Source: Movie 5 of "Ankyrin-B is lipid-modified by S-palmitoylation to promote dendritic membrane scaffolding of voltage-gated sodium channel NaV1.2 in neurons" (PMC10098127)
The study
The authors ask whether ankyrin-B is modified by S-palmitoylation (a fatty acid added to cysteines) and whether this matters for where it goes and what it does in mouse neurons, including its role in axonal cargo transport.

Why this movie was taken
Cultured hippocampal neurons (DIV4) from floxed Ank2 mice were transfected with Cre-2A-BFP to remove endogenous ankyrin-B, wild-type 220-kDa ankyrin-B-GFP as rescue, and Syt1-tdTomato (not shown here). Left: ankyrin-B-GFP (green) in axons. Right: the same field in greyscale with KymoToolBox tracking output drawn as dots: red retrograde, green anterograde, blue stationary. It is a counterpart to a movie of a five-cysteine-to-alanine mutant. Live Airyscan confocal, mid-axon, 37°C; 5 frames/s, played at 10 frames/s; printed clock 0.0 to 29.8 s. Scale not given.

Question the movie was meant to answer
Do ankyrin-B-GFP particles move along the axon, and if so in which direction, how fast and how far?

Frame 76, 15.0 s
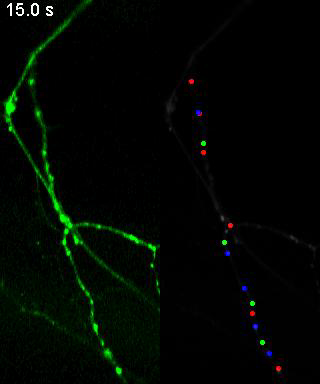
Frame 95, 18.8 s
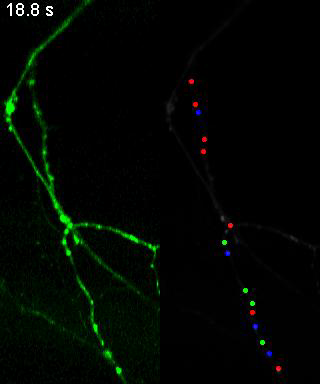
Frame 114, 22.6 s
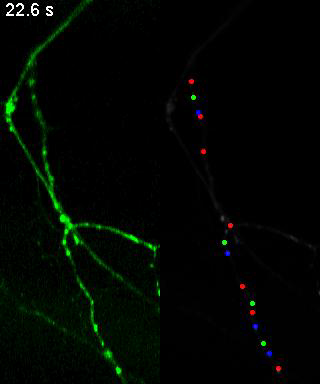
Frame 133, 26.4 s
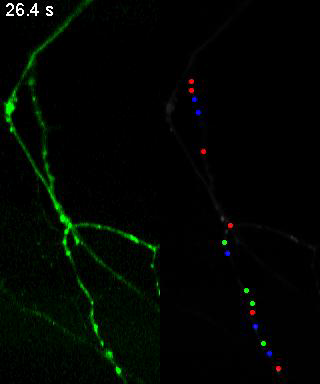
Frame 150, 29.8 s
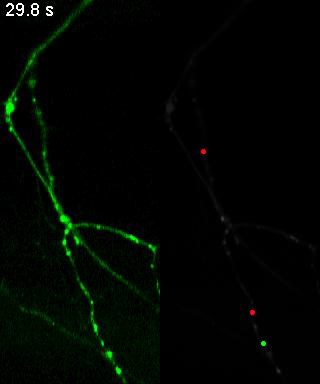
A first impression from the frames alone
One ankyrin-B-GFP carrier oscillates in a sawtooth between repeated turning points, slow anterograde and fast retrograde. After its pause the tracked carrier drifts anterograde (about 17-20 s), waits, returns retrograde (about 21-23 s), drifts anterograde again (about 23.5-27.5 s) and turns back (about 28 s). Both downstream turns fall at nearly the same place, just short of the fixed neighbour, and the upstream turns also lie close together. The two anterograde legs have similar slopes, while the retrograde legs are roughly twice as fast. Free motor switching would not be expected to reuse the same limits. A short elastic tether, a local microtubule gap or polarity defect, or weak kinesin pulling against bursts of dynein could. Ankyrin-B is known to couple dynactin to organelles, so confined bidirectional motion of an ankyrin-B-bearing carrier is relevant to its function. Only about two cycles of one carrier are seen, and straight track segments may smooth the shape.

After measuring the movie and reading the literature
One axonal vesicle zigzags over a few micrometres
One vesicle carrying both ankyrin-B and a synaptic-vesicle protein really does zigzag over a few micrometres of axon and turned twice at nearly the same place, but this is one vesicle in one of three testable fields, its other limit is not reused, and the paper already plots the track.

What cannot be tested comes first. Motors, microtubules and tethers are not labelled, the recording lasts 30 seconds, and the ankyrin-B-null movie has almost no moving carriers. So no mechanism, and no role of ankyrin-B in this motion, can be claimed. Everything below concerns one carrier in one field.

The motion itself is real. The coloured dots come from trajectories the authors traced on a kymograph, so I rebuilt the kymograph from the raw green panel and found the same zigzag. Movie 3 shows the same field in the Syt1 channel, with the same line and turns. The carrier therefore appears to bear both proteins, although some bleed-through cannot be ruled out. The field does not drift.

The details that made it look unusual survive only in part. The two downstream turns agree to 1-2.5 px, a few tenths of a micrometre. The two upstream turns are about 5 px apart in both channels, beyond bootstrap error. The retrograde leg is about twice as fast as the anterograde legs in one cycle of two. Earlier, raw signal runs past the supposedly limiting neighbour and back, mostly unmarked by the dots; two signals had just met, so it may not be the same carrier. A fixed pair of limits, or a short tether, fits this poorly.

A faint stationary spot present before the carrier arrives lies close to both downstream turns. The Syt1 signal there rises at both turns, but the GFP signal clearly rises only at the first. Weaker spots lie about every 10 px, so turning near one is not surprising, and the carrier passed this position earlier without a clear stop. With random leg lengths, turns this close occur in roughly 8-32% of trials.

The repeated pattern appears in none of the three other fields. A palmitoylation-dead field shows one out-and-back trip with the opposite asymmetry, read from drawn dots.

The paper prints this trajectory in Figures 5A and 5C and counts 'Reversing' particles, without discussing turning sites. The nearest published case is C. elegans synaptic-vesicle precursors pausing, and sometimes reversing, at microtubule ends; reversals also arise from purified motors alone. What is left as new is one mouse carrier turning twice near one place.

I conclude that this is ordinary bidirectional vesicle transport. A favoured turning site is possible but not shown; a long two-colour recording of many carriers crossing that spot would decide it.

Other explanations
1. Microtubule end/gap or resident organelle near 46 px that favours pausing and turning: 0.13. For: 2 of 2 downstream turns in frames 83-147 there; C. elegans synaptic-vesicle precursors pause and occasionally reverse at microtubule ends. Against: the carrier passes this position around frames 50-57 with no clear stop; spots lie about every 10 px; C. elegans reversals are a small fraction; no microtubule label.
2. Elastic tether: 0.03. Against: upstream turns 5 px apart, excursion to 60 px, no repeated fast recoil, stationary pauses (drawn as 1.4-2.6 s).
3. Two crossing carriers or identity swap in frames 83-147: 0.06. For: faint extra GFP streaks near frames 75-85; merging with the resident spot at each downstream turn could hide a swap. Against: one continuous line in both channels after frame 51.
4. Tracking, drift or compression artefact: 0.02. Against: raw kymographs in two channels, drift at most 0.05 px, authors' own kymographs. Bleed-through not excluded, but relative spot brightness differs (35 px: 1.3 GFP, 0.6 Syt1).
5. Ankyrin-B-specific weak kinesin against dynein bursts: 0.01. Against: asymmetry in 1 of 2 cycles; the one excursion read off in Movies 4/6 has the opposite asymmetry (drawn dots, not fitted: antero about 11-15, retro about 7-8 px/s).

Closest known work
Nearest: PMC7873188 (opened, passages). C. elegans GFP::RAB-3 vesicles pause at fixed axonal sites taken as microtubule ends, and a small fraction reverse there. Same: pausing and reversal of synaptic-vesicle precursors at fixed sites. Differs: many vesicles per site, worm, no ankyrin-B. Left as new: one mouse Syt1/ankyrin-B carrier turning twice near the same place; no mechanism.
PMC10098127 (source, opened): same carrier plotted, turns not analysed.
PMC10662051 (opened, passages): purified dynein-dynactin-BICD2 and kinesin-3 vesicles run, pause and reverse without regulators; in vitro, no reused site.
PMC10657820 (opened, one passage): recycled vesicles, under 7% of control tracks reversed after pausing.
PMC10645962 (opened, passages): cargo jams and a U-turn of a cargo pair in live cells; no ankyrin-B.
PMC5089861 (abstract only): ankyrin-B binds dynactin and promotes long-range organelle motility in fibroblasts.

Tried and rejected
Tracker interpolation creating the shape: rejected. Drift: rejected. Neighbour as barrier: rejected. Both limits reused: only the downstream one. Consistently faster retrograde: 1 of 2 legs. Asymmetry elsewhere: opposite in the one excursion read in Movies 4/6. Dot colours as net direction: unreliable, many vertical tracks are red or green. First dot extraction for Movie 2 used the wrong panel split, redone. The 2014 neuronal ankyrin-B-dynactin paper was not found and is not cited as read.

